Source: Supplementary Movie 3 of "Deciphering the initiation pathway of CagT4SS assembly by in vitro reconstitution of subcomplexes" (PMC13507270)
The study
The authors purify recombinant proteins of the Helicobacter pylori Cag type IV secretion system (CagX, CagY and CagM; genes from strain G27, expressed in E. coli) and study, without cells, how each behaves alone and together, using electron microscopy, hydrogen-deuterium exchange and high-speed atomic force microscopy (HS-AFM).

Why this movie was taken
It is part of the description of each protein alone at low concentration. Wild-type CagM without its signal peptide (0.05 µM in 20 mM HEPES, 100 mM NaCl, pH 7.2) was placed on bare mica and scanned continuously in liquid at 0.1 s per frame. An earlier cryo-EM model covers only the C-terminal domain of CagM; about 180 N-terminal residues are unresolved. There is no fluorescent marker: the colour scale shows height, brighter meaning higher above the mica. A label in the first frame reads "CagM monomer". The caption mentions a height profile, which is not visible in the first or last frame. The printed clock runs from 0.00 to 4.40 s. Scale bar 15 nm.

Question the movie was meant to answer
What does a single CagM molecule look like, and does its shape change over time?

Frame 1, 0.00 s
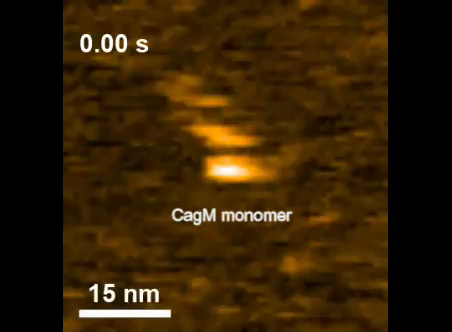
CagM is a building block of the outer-membrane core complex of the Cag type IV secretion system, the machine *H. pylori* uses to inject the CagA oncoprotein into gastric epithelial cells. In the bacterium, it assembles in the cell envelope with CagX, CagY, CagT and Cag3. Here the protein is alone and dilute on mica, without membrane or partners, so the experiment asks what shape one subunit adopts before assembly and whether that shape is fixed.

At the start, the molecule labelled as a monomer is extended and uneven rather than a single compact globule. It has one tall mass, roughly 10 nm across including tip broadening, and a lower, patchy trail that brings the whole to about 25 nm. The tall mass is probably a folded domain, plausibly the C-terminal one resolved by cryo-EM, and the trail may be part of the unresolved N-terminal region, but height alone cannot identify either end. The trail is broken along the scan lines, as expected if a loosely held segment moves while the tip passes, though drift of the whole molecule or poor tip tracking could also cause this. One frame cannot separate these, nor independently prove that this is a monomer; later frames can test whether the two parts stay together.

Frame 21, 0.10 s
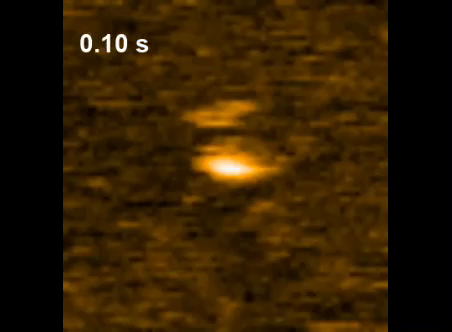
CagM has kept its tall domain in place while the lower part of the molecule has rearranged within a single scan, as expected if a firmly adsorbed folded domain carries a more mobile segment. The tall peak has moved by less than about 1 nm. The trail that stretched away from it is now one low lobe, about 9 nm from the peak, and the whole spans roughly 15 nm instead of 25 nm. Drift of the entire molecule, raised earlier, is therefore a poor explanation for the broken trail.

The gap of about 3 nm between the lobe and the tall domain probably holds a linker too thin or too fast for the tip to follow, although a separate small molecule nearby is not excluded. Thermal motion on mica could produce this retraction, but the tip may also push a loosely held segment. With only two scans, it is too early to call these distinct conformations.

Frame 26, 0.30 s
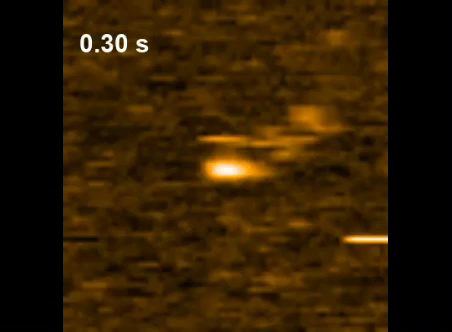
CagM's low segment swings around its anchored tall domain and then stretches out again, so the earlier retraction was reversible. By 0.20 s the low lobe had turned roughly 70-80° about the tall domain, to about 11 nm from its peak. At 0.30 s it is a patchy chain ending in a small raised patch about 16 nm away, and the whole spans about 24 nm, close to its starting length. The tall peak has shifted by only about 1 nm.

The repeated return of low material within reach of one fixed domain favours a tether over a separate small molecule, though without a continuous link that is not proven. A flexible N-terminal region of about 180 residues could easily span this distance, and the end patch may be a small folded or collapsed part of it. The streak beside the tall domain fills about one scan line, so it may be a segment caught moving. Tip pushing remains possible.

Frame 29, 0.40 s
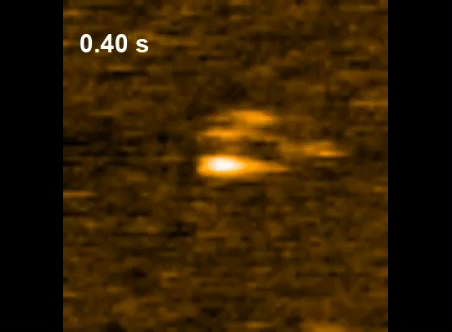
CagM's low segment has rearranged again within one scan while the tall domain held its place, its peak shifting by only about 1 nm. Low material now shows mainly as one lobe about 9 nm from the peak and a fainter patch about 16 nm away in another direction, with weak signal between them. This could be one chain bent into an arch. However, the tip crosses these two places about 10 ms apart, so a fast segment could also be recorded twice.

The streak seen beside the tall domain at 0.30 s is back at the same offset, about 5 nm from the peak, and slightly thicker. That makes it less likely to be a single-line accident; part of the chain probably rests there for some of the time. With no low patch keeping a constant shape, the segment behaves more like a flexible chain than a rigid arm, though tip pushing remains possible. The tall domain's longer tail follows the scan direction and may be tip lag.

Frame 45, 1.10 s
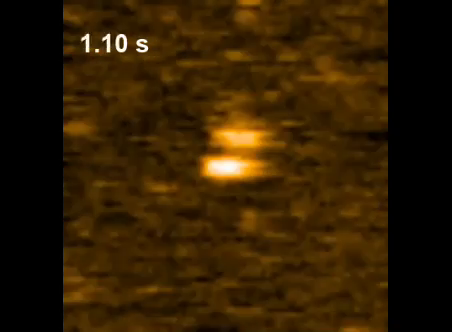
CagM's mobile segment gathers into a second compact lobe beside the tall domain, loosens for one scan and gathers again, while the tall domain stays anchored and little changed. Until 0.60 s the segment was still spread out, with a low band beside the tall domain and a separate patch about 15-18 nm from its peak. From 0.70 s material collects in one lobe, first about 7 nm away and then 4.5-5 nm by 0.90 s, when it stands almost as high as the tall domain. At 1.00 s that lobe is broken into streaks about 3-4.5 nm out with a diffuse fan reaching about 12-13 nm, yet at 1.10 s a lobe, somewhat lower, stands again about 5 nm away in the same direction.

The return to one place suggests a preferred resting position that is held only weakly. Part of the N-terminal region may be collapsing there, or a small folded subdomain may be docking. The C-terminal part itself is another candidate, because by cryo-EM it consists of two helical subdomains joined by a hinge (PMC7511236). This revises my earlier picture of a purely flexible chain. A second molecule cannot be excluded, nothing here identifies the lobe or shows true folding, and tip pushing could have caused the loosening at 1.00 s.

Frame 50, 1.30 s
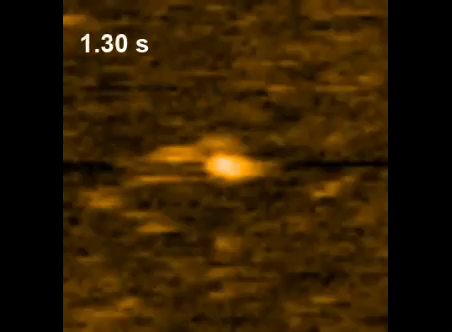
CagM's compact second lobe does not last: it first moves away from the tall domain, then gives way to a low, spread-out segment on the other side. At 1.20 s the lobe is still distinct but about 7 nm from the tall peak instead of 5 nm, with faint low material between them. One scan later it is gone. A low shoulder now hugs the tall domain and runs into an arm reaching about 12-13 nm, roughly 110-120° from the lobe's former direction. The tall domain stays within about 1 nm of its place.

Probably the compact part loosened and its chain spread on the mica. Since the lobe had already come apart briefly at 1.00 s, the gathered state seems to come and go over about half a second rather than being locked. The nearly continuous arm favours a tethered segment over a second molecule, though a neighbour could have desorbed, and so sudden a change could reflect a tip push. The tall domain also looks lower, but a dark baseline across the same scan lines makes that height unreliable.

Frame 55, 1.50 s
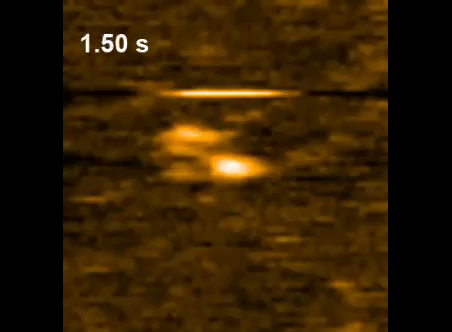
CagM's mobile segment gathers into a compact lobe again, now on the side where the spread-out arm lay at 1.30 s, then partly loosens. At 1.40 s the lobe is lower than the tall domain and about 8 nm from its peak, with a separate thin patch about 13 nm away. By 1.50 s it is about 8-9 nm away in nearly the same direction, but flatter, with faint material running back toward and alongside the tall domain, which has shifted only about 1 nm.

Gathering on a different side suggests that the compact form does not need one docking site on the tall domain. This fits a tethered chain or small subdomain better than a neighbour that left and was replaced, though a second molecule is still possible. At 1.40 s the lobe ends abruptly along a scan line, so the segment may have jumped mid-scan, freely or pushed by the tip. The intense single-line streak at 1.50 s is probably a tip disturbance or a passing molecule, not an extended chain.

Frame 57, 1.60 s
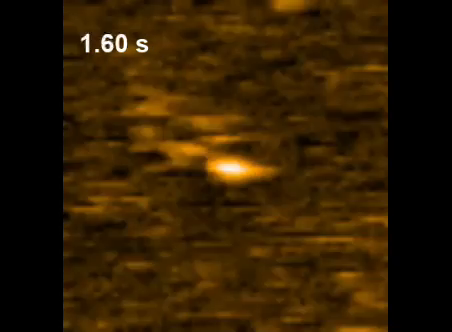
CagM's second-side compact lobe has come apart, and the mobile segment is spread thinly over the same side of the anchored tall domain, whose peak has moved by less than about 1 nm. Where the lobe stood, there are now only low, broken patches. One runs from the edge of the tall domain out to about 12-13 nm, and fainter ones lie mostly 14-20 nm out.

This compact form was distinct in only two scans, about as briefly as the earlier gatherings around its 1.00 s interruption, so gathering and loosening recur without a fixed duration. Probably weak contacts within the N-terminal region, or between it and mica, form and break. Patches scattered across separate scan lines fit a chain moving during the scan better than several stable pieces, but tip pushing could also have dispersed it. The intense streak is gone, supporting a passing disturbance rather than part of CagM.

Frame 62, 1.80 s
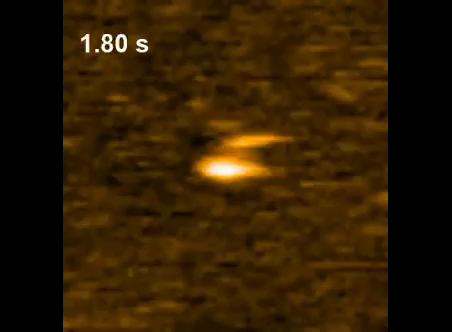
CagM's mobile segment draws in and gathers beside the tall domain again, after lying spread out on one side at 1.60 s. By 1.70 s most of that spread material is gone. A low band now lies about 6.5 nm from the tall peak, joined to it by a faint bridge, and only weak patches remain, about 16-19 nm out. At 1.80 s the band is higher, about 1 nm closer at 5.5 nm, and has turned about 45° around the tall domain, with a low shoulder between them. The tall peak moves less than about 1 nm.

The bridge and shoulder strengthen the case for a tether, though they do not prove it. The segment probably collapses under weak contacts within itself or with the tall domain, much as the lobe did at 4.5-5 nm. Unlike that lobe, this one is only a few scan lines thick and drawn out along the scan direction, so it may still be moving or being dragged by the tip. Later scans must show whether it is stable.

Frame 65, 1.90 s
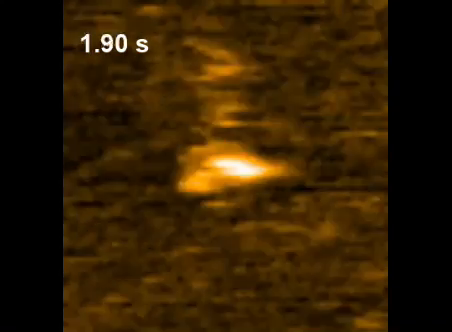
CagM's latest compact form loosens within one scan, and the mobile segment appears both stretched out and wrapped close around the tall domain. The band beside the domain is gone. A broken column of low patches now runs outward at about 8-10 and 16 nm from the tall peak, with a faint wisp near 19-21 nm. A low skirt and a small lobe, about 6-8 nm from the peak, sit on the side roughly opposite the former band. Probably the chain's weak contacts broke and it spread over the mica. Near and far patches are scanned tens of milliseconds apart, so a fast chain could be recorded in several places.

The tall domain changes too: it is now a slanted ridge, and its peak has moved by about 2.4 nm, more than the usual 1 nm. My "anchored" description therefore needs softening, since the domain may rock or turn on the mica. Chain lying against it, or a tip push, could also alter its outline.

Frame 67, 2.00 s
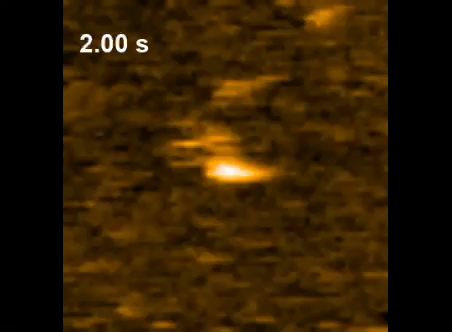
CagM's mobile segment lets go of one flank of the tall domain and now extends from the other as a broken chain. The small lobe and most of the skirt seen at 1.90 s are gone. Low material instead joins the tall domain directly, continues to about 6 nm from its peak, and reappears after a weak gap as a slanted patch about 14 nm out, tapering to about 17 nm. Thin streaks beside the joined part are probably chain moving as the tip passes.

The tall domain is a compact wedge again, its peak about 1.7 nm from the last position. Losing the skirt and the slanted ridge together suggests that chain lying against the domain may have caused part of the altered outline at 1.90 s, though slight rocking or tip pushing could do the same. The direct junction again favours a tether. A faint patch almost 30 nm away has no visible link and may be a passing molecule, so I do not assign it to CagM's chain.

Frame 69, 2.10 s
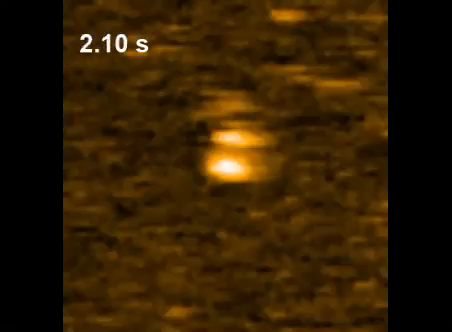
CagM's mobile segment gathers again, pulling much of its mass into a tall lobe against the anchored domain. Where low chain joined the domain at 2.00 s, a lobe now stands only about 5 nm from the tall peak and nearly as high, with intermediate height between them. The side streaks are gone. The tall peak moves by less than 1 nm, so it is mainly the segment that has rearranged.

The segment does not collapse completely: a low patch remains about 10 nm out, fading by about 12-13 nm, so probably part of the chain compacts while the rest stays loose. The lobe stands at nearly the same distance, direction and height as at 0.90 s, suggesting a recurring arrangement, perhaps held by weak contacts with the domain. However, its sharp edge along a scan line means the tall domain could instead have hopped mid-scan and been recorded twice; persistence in the next scan would argue against that. The thin streaks about 20 nm out have no visible link to CagM.

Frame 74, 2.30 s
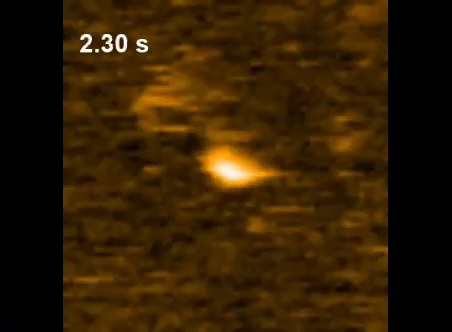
CagM's compact form loosens in steps, and the mobile segment then spreads into a broad, thin patch well away from the tall domain. At 2.20 s the lobe is still there but lower and frayed, about 6 nm from the tall peak instead of 5 nm, with a clearer dip between them. Its persistence makes the mid-scan hop I raised at 2.10 s less likely.

By 2.30 s the lobe is gone. A faint patch remains about 6 nm out, and diffuse material, partly outlining a loop, lies about 10-20 nm away, turned roughly 50° from the lobe's direction. The tall peak has shifted by about 1.3 nm.

Probably the weak contacts holding the lobe gave way and the chain, perhaps the N-terminal region, spread over the mica. The loop may be a bent chain or successive positions of a moving one. The link to the tall domain is faint, so a tether remains an inference, and tip pushing may have helped.

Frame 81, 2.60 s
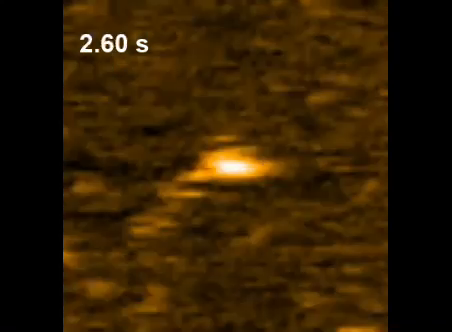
CagM's mobile segment draws in once more, disperses, and then swings to a different side of its anchored tall domain. At 2.40 s the spread material seen at 2.30 s has vanished, and a lobe, lower than the tall domain, stands about 5 nm from its peak, where only a faint patch remained before. A short arm slants outward to about 10 nm, so probably only part of the chain compacts. By 2.50 s the lobe is reduced to streaks about 5-14 nm out, with weak patches to about 16 nm. At 2.60 s a chain of low patches leaves the tall domain roughly 70-80° from those streaks and fades about 18-20 nm away, while the tall peak has shifted by less than 1 nm.

The chain now joins the domain directly, which strengthens the case for a tether. A single-scan gathering suggests weak, transient contacts, and the swing suggests a freely pivoting linker. A low shoulder persists on the former side, perhaps residual chain or a changed domain outline. Tip pushing remains possible.

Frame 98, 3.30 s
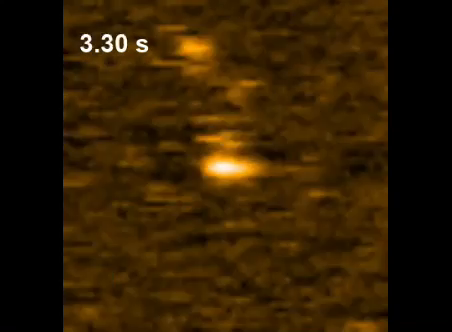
CagM's mobile segment explores the mica around its tall domain, then reaches out on another side, ending in a raised patch. At 2.70 s the shoulder seen earlier becomes a lobe about 4 nm from the tall peak, suggesting that it was chain, while an arm reaches about 10 nm on the former chain side. At 2.80-2.90 s the tall domain stands nearly clear, with loose streaks mostly 8-15 nm out. By 3.00 s an arm joins it again, and at 3.10 s a diffuse fringe covers much of one side, probably rapidly moving chain. At 3.20 s the segment is spread thinly over that side, in broken patches from about 7 to 22 nm.

At 3.30 s broken patches lead to a small mass about 21 nm out, roughly 105-110° from the chain's 2.60 s direction. It lies farther out and stands higher than the 0.30 s end patch, but both would fit a small folded or reversibly collapsing part near the segment's far end. The gaps and the long distance still allow a passing molecule. The tall domain's small shifts and stepped outline at 3.00 s suggest slight rocking, though tip pushing could contribute.

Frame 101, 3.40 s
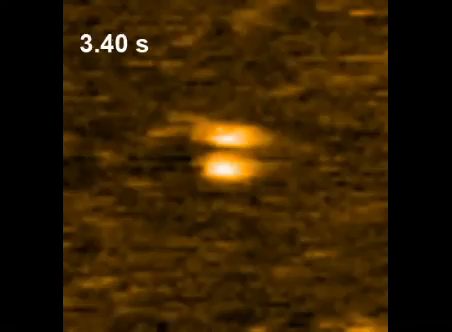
CagM's mobile segment snaps back from its long reach and packs into a tall lobe beside the anchored domain, within one scan. The far mass at about 21 nm and the patches leading to it are gone. A lobe almost as high as the tall domain now stands about 5 nm from its peak, while that peak has shifted by less than about 0.5 nm. Two thin wisps leave the lobe, reaching about 12-13 nm from the tall peak, so probably some chain stays loose.

The far mass vanishing just as the lobe appears fits one tethered segment recoiling better than a passing molecule, though departure of a neighbour is not excluded. The lobe is taller and broader than the end patch was, so probably more of the chain has gathered. It stands at nearly the same distance and direction as at 0.90 and 2.10 s, which points to a preferred, weakly held position. Its sharp edge along a scan line again allows a mid-scan hop recorded twice, but the domain would have to hop by the same 5 nm on each occasion. Tip pushing also remains possible.

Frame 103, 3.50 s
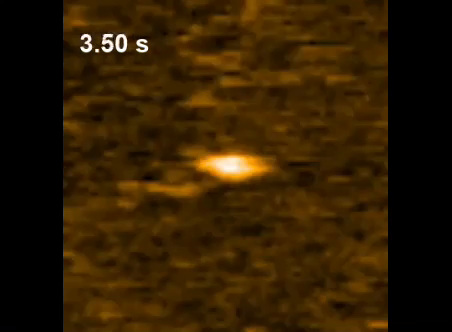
CagM's mobile segment unpacks from the tall lobe and stretches along another side of the molecule within one scan. The lobe has vanished, leaving only a faint shoulder on the tall domain. A thin, low arm now starts about 6.5 nm from the tall peak and runs out to about 14 nm, roughly 110-125° from the lobe's direction, with weak, scattered patches to about 18 nm. The tall peak has shifted by only about 1 nm.

Probably the weak contacts that held the lobe broke and the chain spread on the mica, not much short of the reach it had at 3.30 s. This time no raised end mass is visible, so if that part is compact at all, it does not seem to stay so. Because the lobe did not persist, the mid-scan hop I raised at 3.40 s remains possible, but the domain would also have had to hop back to within 1 nm. The faint gap before the arm leaves the tether inferred, and tip pushing could also have spread the chain.

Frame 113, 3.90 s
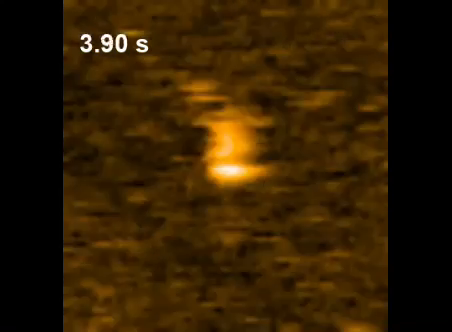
CagM's mobile segment gathers, loosens, unfurls and then packs into a thick column beside its tall domain, whose peak stays within about 1 nm. At 3.60 s a lobe stands about 6.5 nm from the tall peak, while low material on the former arm side reaches about 13-14 nm. By 3.70 s the lobe has gone, leaving a shoulder against the domain and a thin streak.

At 3.80 s a nearly continuous chain leaves the domain, bends and ends about 22-25 nm away. This is the clearest evidence yet for a long, flexible tether, probably the N-terminal region: HS-AFM of disordered proteins on mica implies a mean end-to-end distance of about 17 nm for 180 residues (scaling law in PMC9776203), so this would be a stretched but reasonable excursion. A low lobe sits on another flank, so only part of the segment unfurls, or a fast chain was recorded twice.

By 3.90 s the long arm is gone. A smooth column of intermediate height extends about 8 nm from the peak, with wisps to about 14-16 nm, suggesting that much of the chain has recoiled. The abrupt step between column and domain still allows a mid-scan shift of the domain, and tip pushing could contribute.

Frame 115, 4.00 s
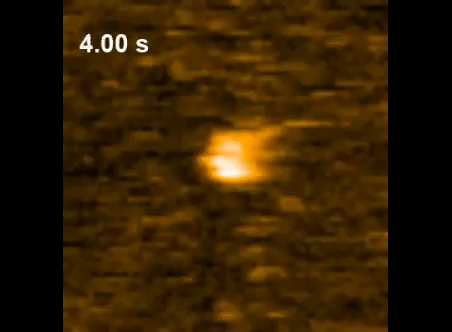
CagM's mobile segment packs more tightly against its tall domain, making this one of the molecule's most compact states so far. The column that extended about 8 nm from the tall peak has shortened to about 5-5.5 nm and now includes a raised lobe about 3.5 nm from that peak, while the wisps beyond it are gone. The tall peak itself shifts by only about 0.5 nm. The abrupt step between column and domain has become more gradual, and material persists on the same side, so the mid-scan shift I raised at 3.90 s is less likely.

Probably more of the N-terminal region has collapsed onto the domain, whose high part has again become a slanted ridge, as at 1.90 s. Chain lying on it, slight rocking or tip pushing could each cause that. Packing seems incomplete: a spur reaches about 10 nm and lines up with a thin streak out to about 16 nm, perhaps chain moving as the tip passes. Faint patches 10-19 nm out on the opposite side have no visible link and barely exceed background, so I do not assign them to CagM.

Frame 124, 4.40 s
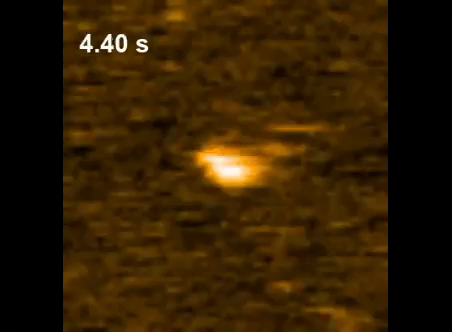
CagM's mobile segment comes off its packed state in steps, pays out again and swings to another side. At 4.10 s the packed material still hugs the tall domain while a faint arm reaches about 17 nm. By 4.20 s a low lobe has separated to about 6.5 nm from the tall peak. At 4.30 s only a thin streak remains near there, and broken patches run in a line from about 13 to 24 nm, turned roughly 50°. At 4.40 s most far material is gone, leaving a low arm to about 11 nm, turned a little further, and a streak out to about 16 nm that is probably moving chain.

The domain stays a slanted ridge even with little chain beside it, so overlying chain is not needed to explain that outline; slight turning, or a tightly bound piece, is as likely.

Across the movie, CagM looks like one persistent compact domain with a segment, probably N-terminal, that reversibly collapses and extends without settling. Tip pushing and the segment's identity remain unresolved.

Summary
CagM, a building block of the Cag secretion system's outer-membrane core complex, is imaged here alone on mica, without membrane or partners. The molecule behaves as one persistent compact domain with a mobile segment, probably joined by a flexible linker. The domain's peak mostly moves about 1 nm or less between scans, at most about 2.4 nm (1.90 s), while the segment rearranges within 0.1 s. It trails outward at 0.00 s, making the whole about 25 nm long, pulls in at 0.10 s and reaches out again by 0.30 s. From 0.70 to 0.90 s it gathers into a compact lobe, loosens at 1.00 s, gathers again at 1.10-1.20 s and spreads sideways at 1.30 s. Shorter gatherings follow, notably at 1.40-1.50, 1.80, 2.10-2.20 and 3.40 s, separated by extended states such as 2.00, 2.30 and 3.20-3.30 s. A nearly continuous chain reaching about 22-25 nm appears at 3.80 s, then packs into a column by 3.90-4.00 s and loosens by 4.40 s. Weak, reversible contacts probably compete with thermal motion, although the scanning tip may also push the segment.

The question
The movie answers partly. A single CagM molecule looks like a compact domain about 10 nm across, including tip broadening, with a thinner, changeable segment. Its overall shape changes repeatedly: extended at 0.00, 2.00, 3.30 and 3.80 s, compact at 0.90, 2.10 and 4.00 s. The domain persists throughout, though its outline varies, as at 4.40 s. The movie does not show which part is which. The 17-25 nm reach suits about 180 disordered residues, for which HS-AFM of other proteins implies a mean of about 17 nm on mica (PMC9776203), but assigning the segment to the unresolved N-terminal residues is inference. Continuity is often broken, and monomer status rests on the label. Tip-driven motion is not excluded, although HS-AFM of other disordered proteins found little tip disturbance (PMC9776203). One molecule over 4.4 s cannot define discrete conformations or rates.

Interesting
First, a lobe nearly as high as the domain recurs about 5 nm from its peak in almost the same direction (0.90, 2.10, 3.40 s). This could be a weakly docked or collapsed state that hides binding surfaces before assembly, or one of the two hinged C-terminal subdomains seen by cryo-EM (PMC7511236) swinging out. Confidence is moderate for recurrence, low for identity and function. Measuring lobe lifetimes across many molecules, tip forces and truncations, with and without CagX, would test it.

Second, a raised mass appears about 16 nm out at 0.30 s and a taller one about 21 nm out at 3.30 s, but not at 3.50 s. The segment may end in a small, marginally stable subdomain, or a neighbour may have passed. Confidence is low. N-terminal truncations or an N-terminal tag visible by height could decide.

Third, about four fifths of the low material 6-14 nm from the peak lies on one half of the domain's surroundings, despite its mobility. In the companion movie of a CagX monomer on the same kind of surface (Supplementary Movie 1), the segment lies mainly on the opposite half, so the scan alone is unlikely to set the side. The linker's exit site and how the domain landed may do so. Confidence is moderate. Rotating the scan direction over the same molecule would test this.

